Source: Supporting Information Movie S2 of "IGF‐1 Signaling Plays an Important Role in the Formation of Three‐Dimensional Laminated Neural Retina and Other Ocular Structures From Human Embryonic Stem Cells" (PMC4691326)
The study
The authors grow human embryonic stem cells (line H9) as floating embryoid bodies in 3D suspension, in minimal medium with B27 and later N2 supplements, for up to 90 days. They compare cultures with and without added insulin-like growth factor 1 (IGF-1) and ask whether eye-like tissues form.

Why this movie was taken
To follow the gross morphology of one floating embryoid body in culture. If it is Movie S2, this is a control culture without IGF-1, but no label confirms the treatment. Images are greyscale transmitted-light (phase) views from a Nikon BioStation CT, a single panel with no fluorescent marker. No clock, scale bar or labels are visible in the frames supplied; interval, culture days and scale are not given. The file has 387 frames, only about 58 distinct, so many are repeats. Background brightness differs between the first and last frames.

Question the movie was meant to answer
How do the outline of the embryoid body and the tissue at its edges change, if at all, during culture?

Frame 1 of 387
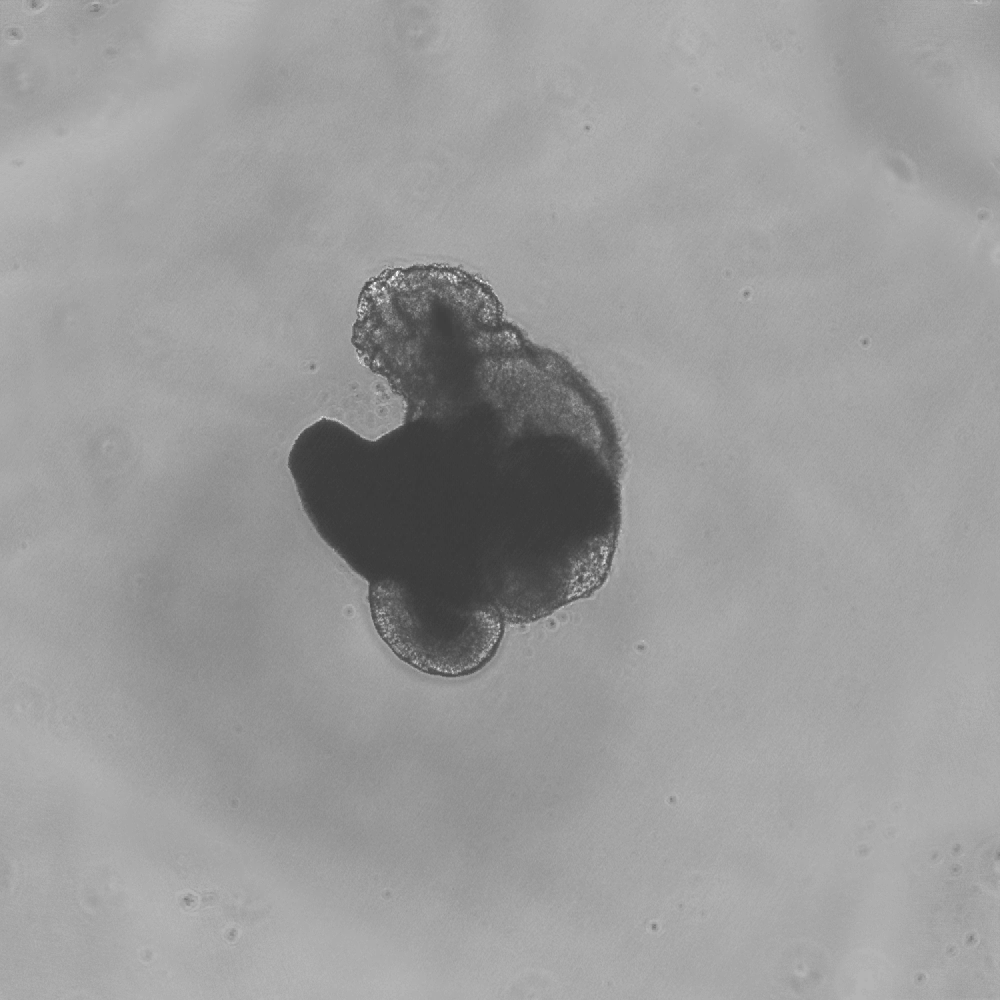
This embryoid body is a floating aggregate of human embryonic stem cells that has already organised into distinct tissue domains. In serum-free medium with B27 and N2, such cells are known to drift toward neural fates: they polarise into neuroepithelium, which can fold, enclose fluid or bulge outward. IGF-1 signals through its receptor to PI3K-Akt and MAPK, supporting survival and growth, and has been linked to forebrain and eye-field formation. The movie asks how this body's outline and edge tissues change, probably without added IGF-1.

Here the body is far from a simple sphere. Its core and one blunt side lobe are so thick and cell-dense that they transmit almost no light, so this darkness need not mean pigment. Around them lie thinner tissues: a smooth, rounded bud with a clear, even rim around a dense centre, probably an epithelium; a broad translucent dome with a defined border, perhaps a fluid-filled cyst; and a ragged, granular lobe whose cells look more loosely packed. Small round bodies beside that lobe and along the lower edge are probably shed or dying cells. The bud resembles an optic vesicle in shape, but without markers its identity, like that of the other lobes, remains open.

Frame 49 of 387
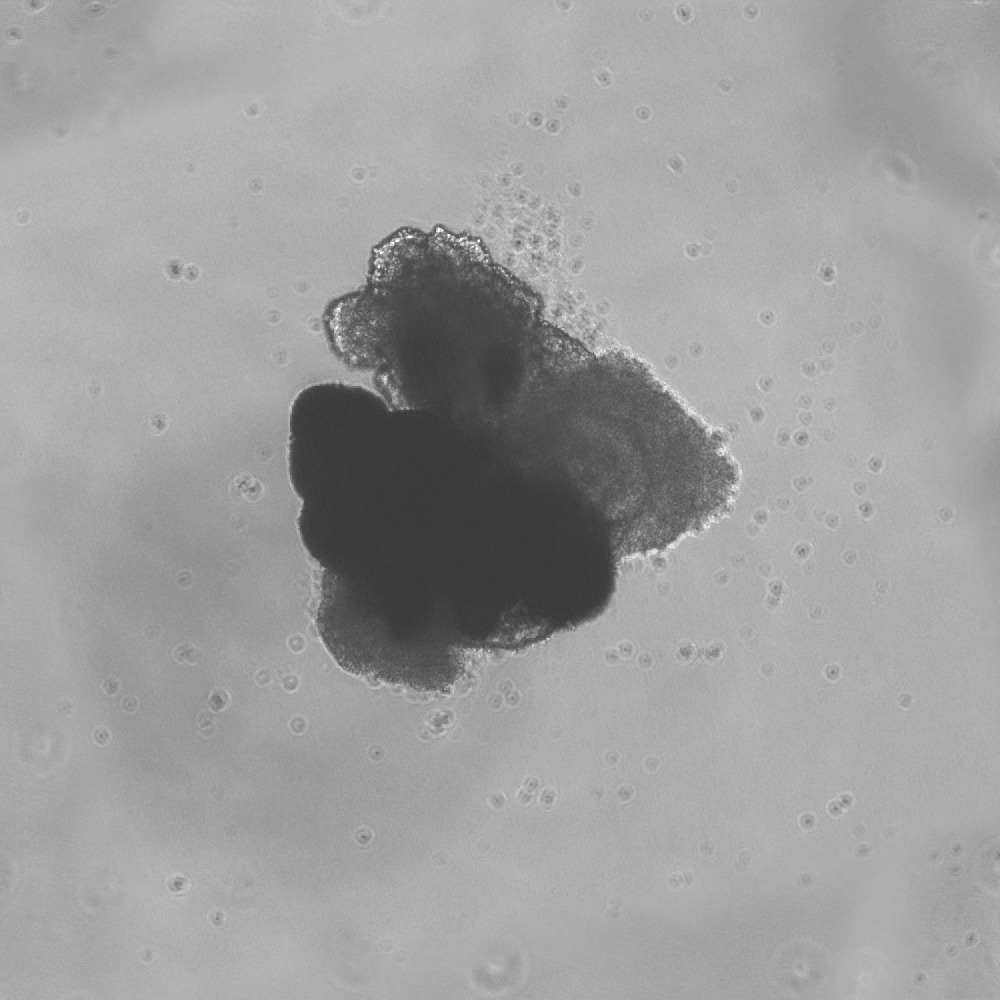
The embryoid body is growing at its edges while shedding many cells. Growth is gradual at first: its projected area rises by about a sixth before anything abrupt happens, as a faint fringe builds outside the dome's border and single round cells gather beside the body. Then, between two views, the dome gives way to a broad, granular lobe with a beaded edge. The dense core changes outline at the same time, so the body probably rolled and exposed tissue already growing there; such a jump is too abrupt to read as growth alone. In its new orientation the body again enlarges steadily, by a little over a tenth, and the granular lobe extends outward, consistent with proliferation. Curved bands inside this lobe may be the old dome wall or a fold. My suggestion of a fluid-filled cyst now looks less likely, because the lobe appears cellular throughout.

The ragged lobe has thickened centrally and become scalloped, with a small side bud, consistent with epithelial folding, though the bud came into view with the roll. The lower bud has lost its clear, even rim, which weakens its resemblance to an optic vesicle. The scattered cells are probably dying or detaching, but no viability marker distinguishes these.

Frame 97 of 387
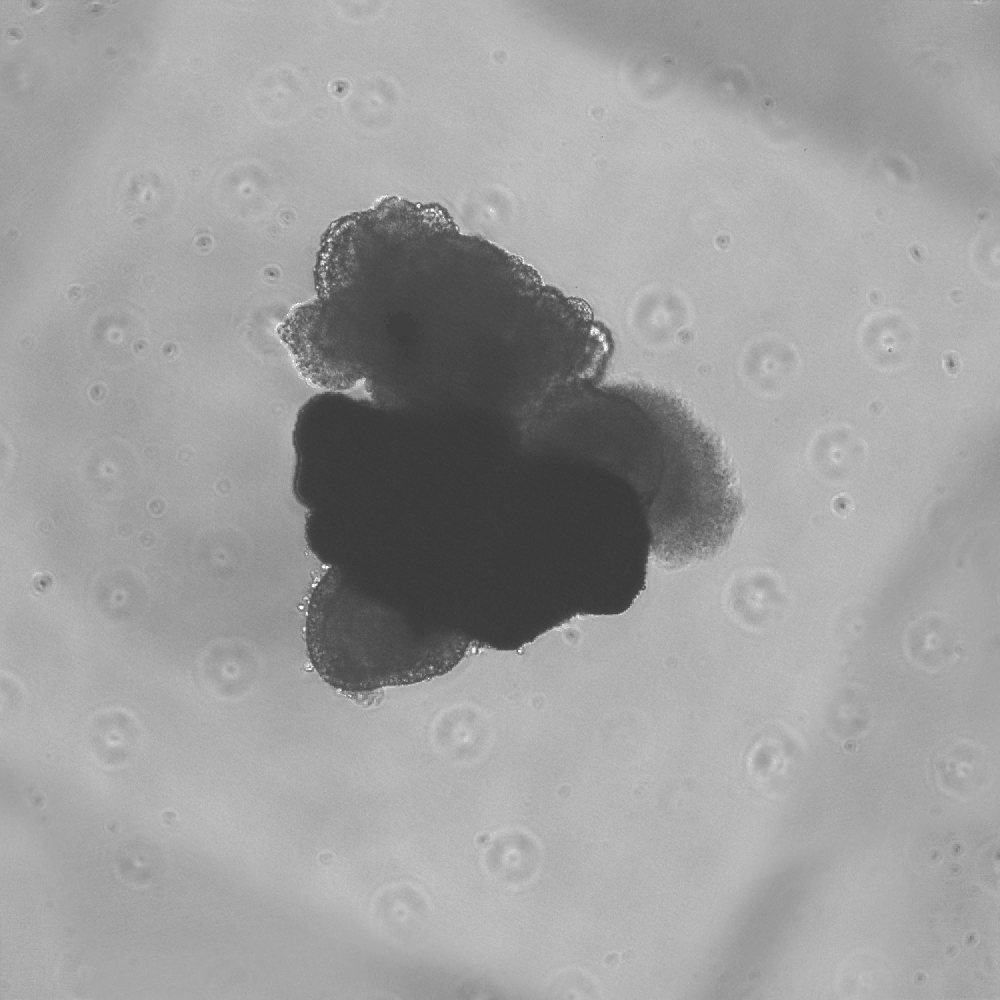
The embryoid body keeps expanding its scalloped upper lobe, while its other edges show how strongly orientation shapes what we see. Early on, the broad granular side lobe abruptly gives way to a smaller, layered dome. The core outline and the dense spot in the upper lobe shift with it, and the nearby loose cells vanish, so the body probably tilted during a medium change, though some loose tissue may also have come away.

Growth then looks gradual: the upper lobe broadens toward the dome, adding clear-walled buds, consistent with proliferating, folding epithelium. A diffuse fringe widens beyond the dome's persistent inner border, perhaps from loosely attached cells moving out or being shed. Round cells reappear around the lower bud, then disperse by the last view, suggesting continued shedding and another disturbance.

The lower bud again shows an even rim, so its earlier loss was probably orientation or focus and should not count against an optic-vesicle-like shape; its identity remains open.

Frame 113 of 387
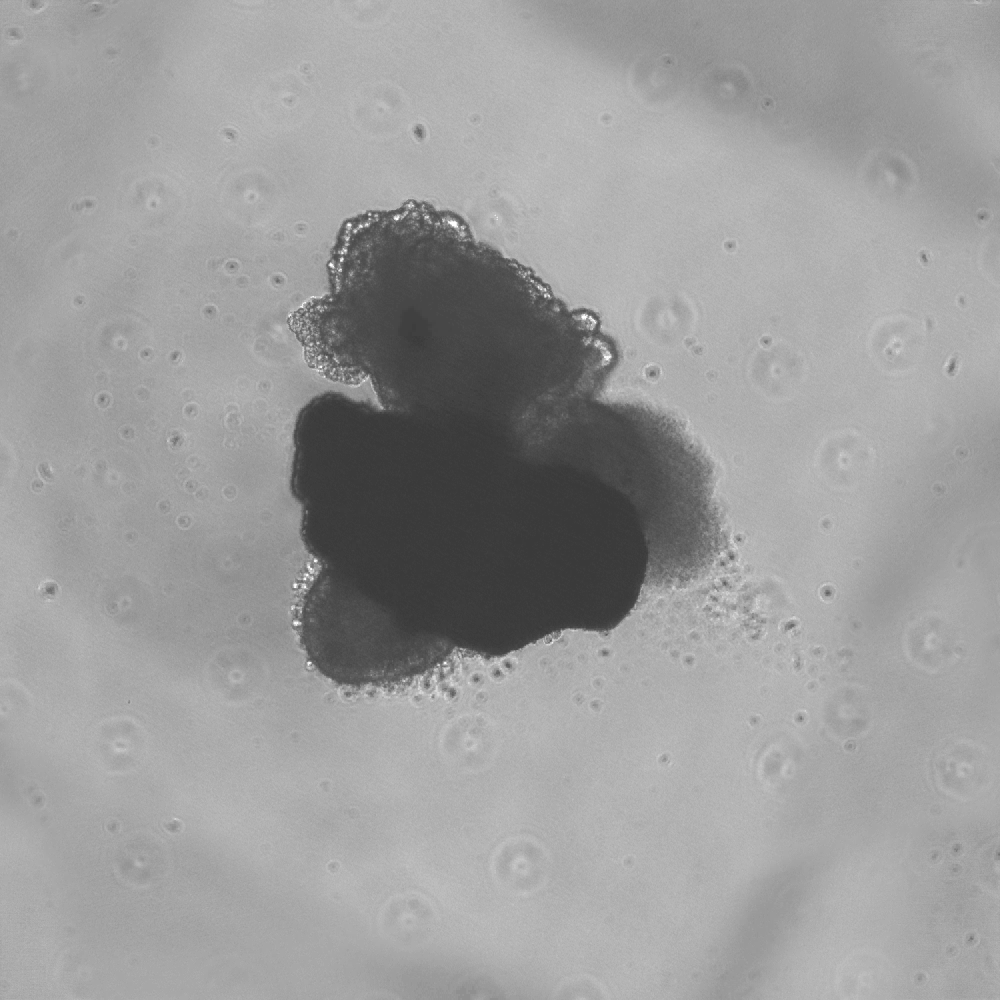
The embryoid body is now mainly losing cells from its edges rather than expanding. Its lobes keep their arrangement, so this is not another roll. Round cells first appear just beyond the dome's lower margin and under the core, then become denser there and along the lower bud. The dome's diffuse fringe draws in slightly as these cells collect beside it, which favours shedding over outward growth of the fringe. Such cells are probably dying or poorly attached, as is common in large aggregates with limited supply to their interior, though some may simply have drifted in.

The upper lobe stays about the same size, but its margin becomes more beaded and refractile. In its side bud, a smooth, darker curved wall stands out again beneath a granular cap. It was already visible before the last disturbance and then blurred, so focus or tilt probably controls when it shows; the boundary itself probably marks a compact epithelium with looser cells outside it.

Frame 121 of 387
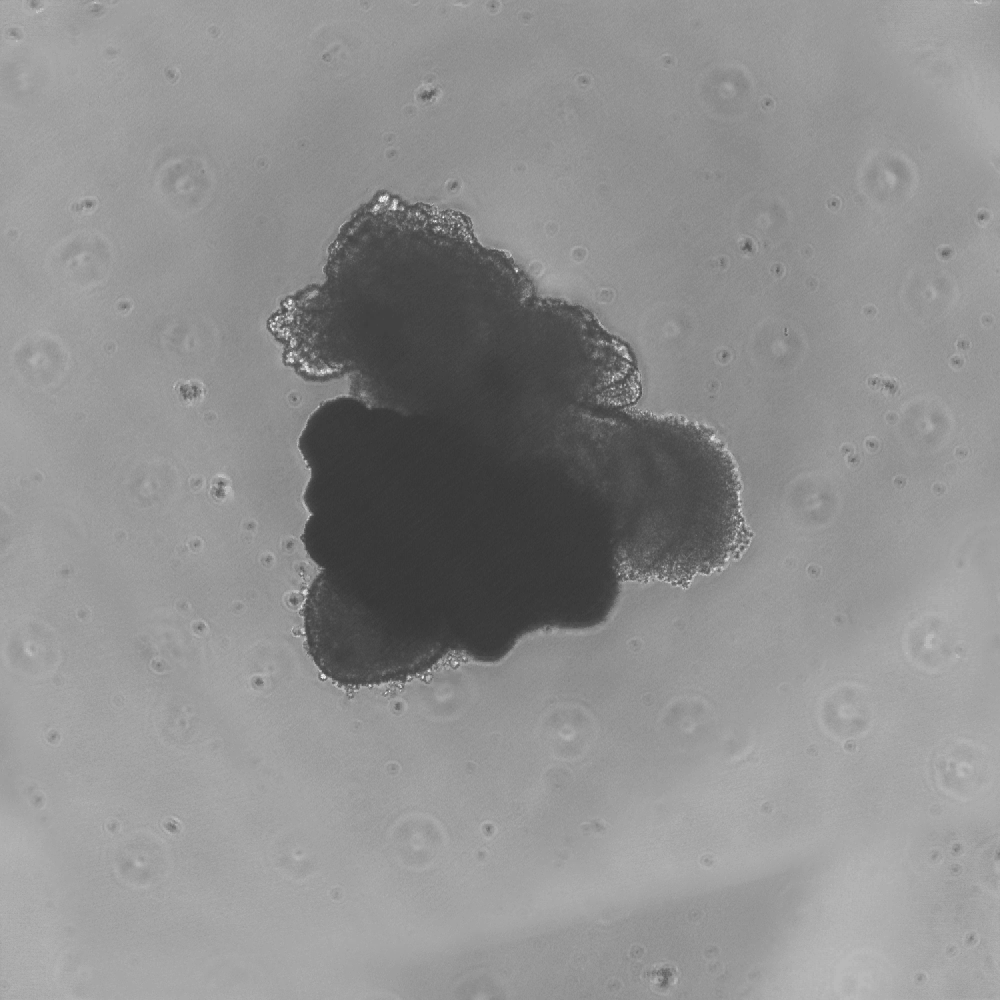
The embryoid body has probably been tilted and rinsed, most likely at a medium change, so this view shows more of its tissue rather than a burst of growth. The loose cells below the dome and core are largely gone, the dense spot in the upper lobe has disappeared, and the core now has a scalloped flank while its opposite edge has drawn back, uncovering more of the dome.

The dome ends in a sharp, beaded margin of small rounded cells. Its earlier diffuse fringe may therefore have been partly out of focus, which weakens my reading that it was drawing in through shedding.

Where the upper lobe meets the dome, two small buds are replaced by a larger one crossed by thin curved walls, probably folded epithelium or adjoining vesicles; some enlargement is possible, but tilt alone could expose it. The lower bud keeps its even rim and a few attached cells, suggesting a stable, compact epithelium.

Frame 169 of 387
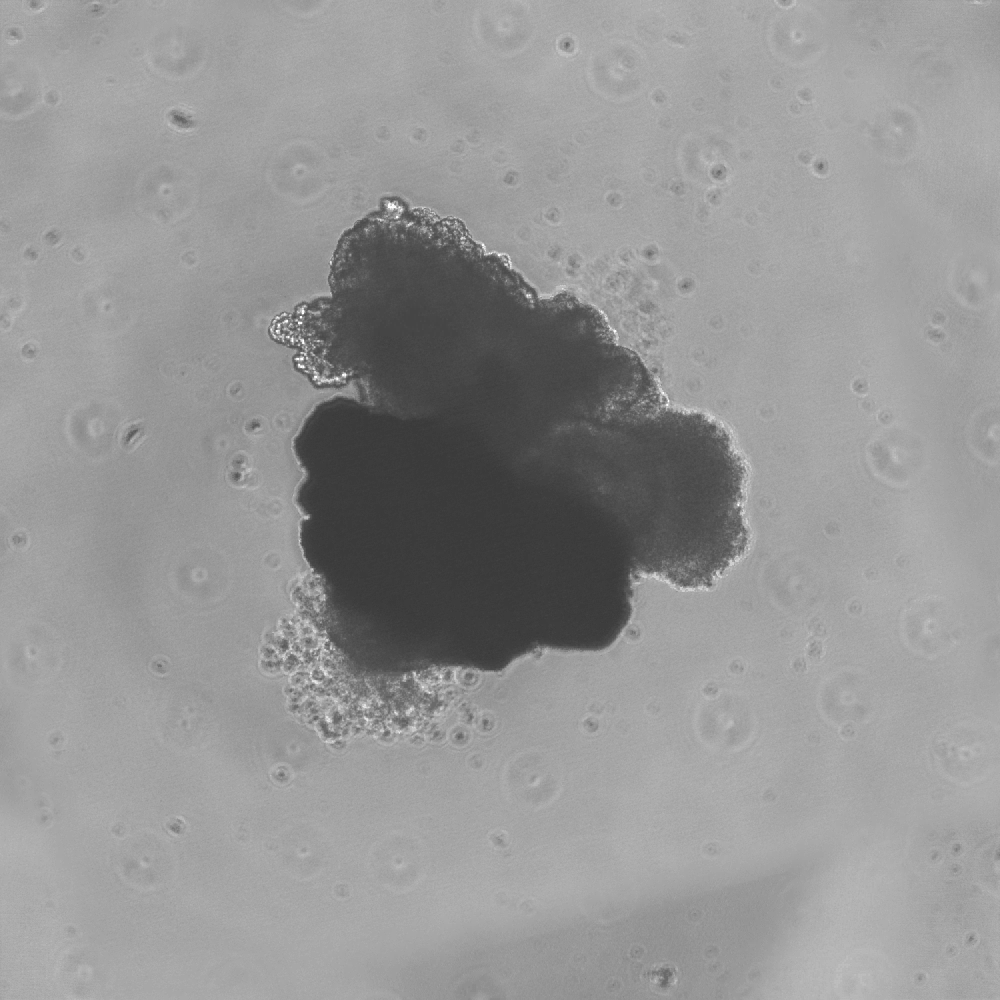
The embryoid body now gathers a thick collar of separate cells around its lower bud, while its overall growth has stalled. The collar starts as single round cells dotted on the bud's surface, thickens beneath the bud, then spreads along its flank until refractile cells several layers deep surround it. The bud's own wall stays smooth and continuous inside the collar for most of this interval, so the cells pile up outside an intact layer; only in the last views does that wall become hard to see, as the bud looks smaller and darker. The cells may be extruded from the bud's outer surface, perhaps as they die, or may be shed elsewhere and stick there. The collar persists when the surrounding debris is abruptly rearranged, probably by a medium change, so its cells are at least loosely attached. The bud's shrinkage could be real, but a slight tilt beneath the core would look the same.

The upper lobe's clear, thin-walled buds become smaller, darker and more beaded, suggesting that their folds compact or collapse, and defocused loose cells later appear beside them. The dome keeps its size but loses many fringing cells, leaving a tighter margin. The core's outline shifts only slightly, so net growth is not evident.

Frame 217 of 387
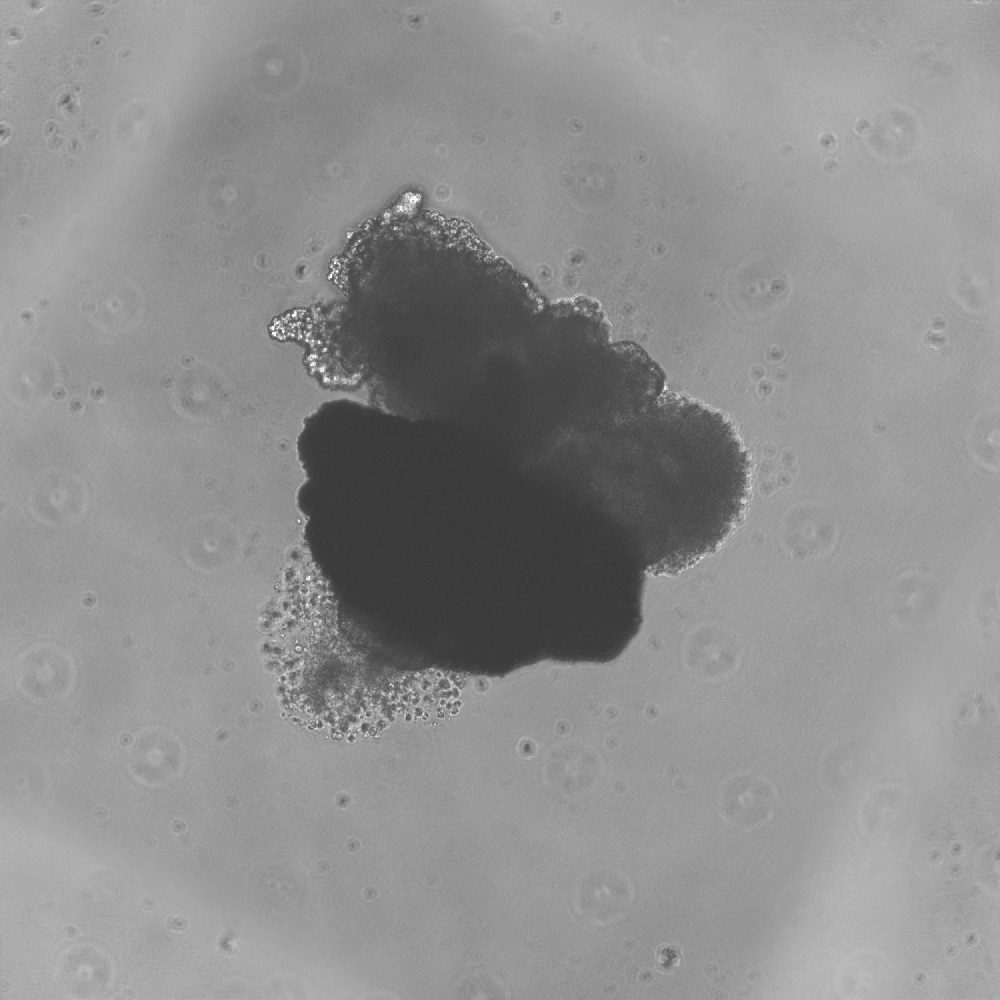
The embryoid body keeps its overall size and lobes, and the collar of cells around its lower bud opens into separate bodies without growing much. The change comes mostly in one step, when loose cells beside the upper lobe also thin out, probably at a medium change: the collar then reaches up the core's flank, and its cells look smaller, darker and spaced by visible gaps. Dying cells that shrink and lose adhesion would look like this, but rinsing and a shift in focus could contribute. In the same view a stretch of smooth, curved wall reappears between the core and the collar. Part of the bud's surface has therefore probably survived, mostly hidden by the core. A denser granular patch emerges within the collar, perhaps packed debris or a detached fragment. Matrix or remaining junctions may hold the collar together.

The upper lobe's tip lengthens from a low nub into a short refractile projection, and a small rounded bud emerges between it and the side bud. This is local outgrowth or extrusion rather than enlargement of the whole lobe. The dome becomes rounder and smoother, but mostly in one step as the core's outline shifts, so a slight tilt is likelier than growth. The upper lobe's thin-walled buds alternate between clear and dark, so my earlier reading of collapsing folds may reflect focus or orientation.

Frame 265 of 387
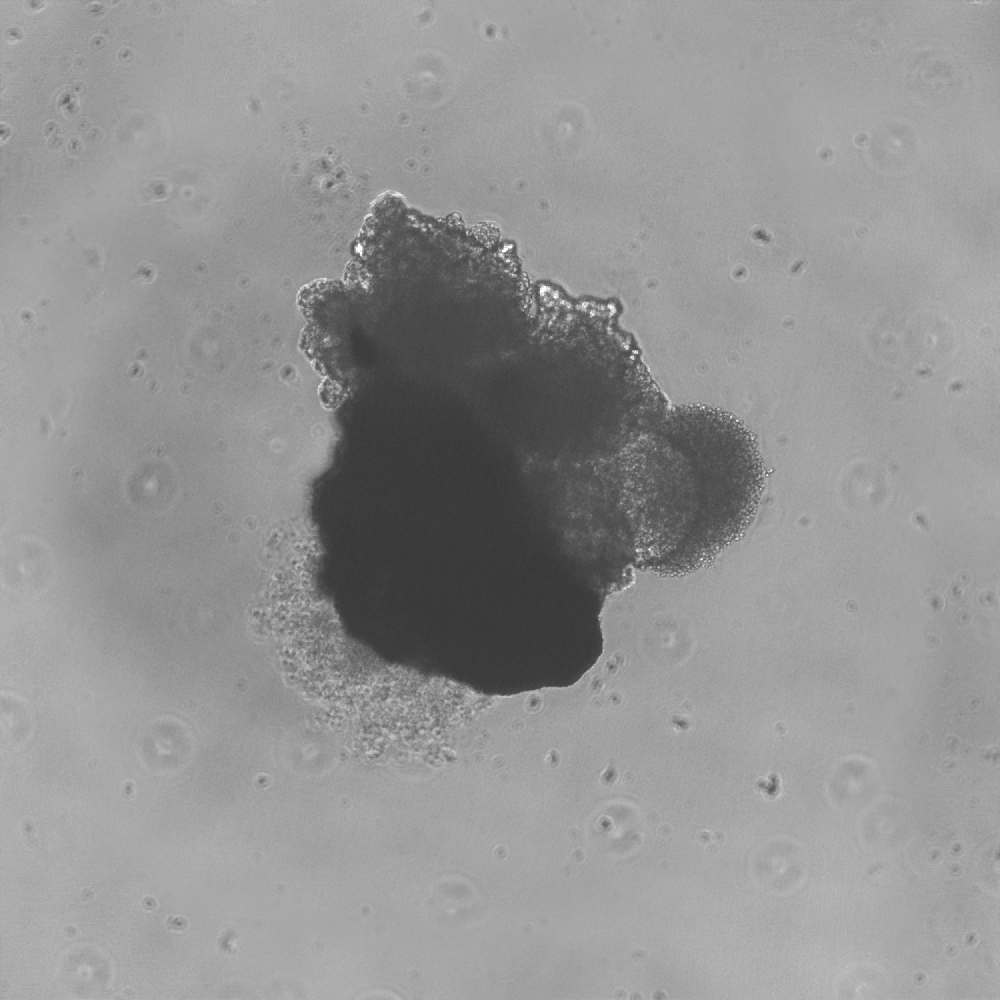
The embryoid body holds its overall size while its edges keep remodelling, then it rolls abruptly and exposes a different face. Before the roll, the collar of cells around the lower bud spreads widely, covering roughly two thirds more area while staying speckled with small separate bodies; continued shedding or loosening would do this, helped by a step at a probable medium change. The bud's wall, still traceable at first, is lost behind the core and collar. The upper lobe's refractile tip grows to about twice its earlier length, and the side bud puts out a finger that then rounds into a ball, as does the small bud next to it. These could be epithelial buds or clusters of cells being extruded. The dome barely changes.

In the last step the core becomes narrower and steeper, its cleft with the upper lobe closes from view, and the loose cells are rearranged, too much at once for growth. The dome now shows a dense, smoothly curved outer crescent around a lighter granular zone. This could be a thick epithelial wall around a thinner region or cavity, or two adjoining lobes seen obliquely; the cyst I discounted is possible again, but a cup-like eye structure cannot be inferred.

The collar stays beside the core through the roll. It blurs while the upper lobe stays sharp, so it probably moved with the body, supporting residual adhesion or matrix. Its missing dense patch probably reflects this defocus or concealment by the core.

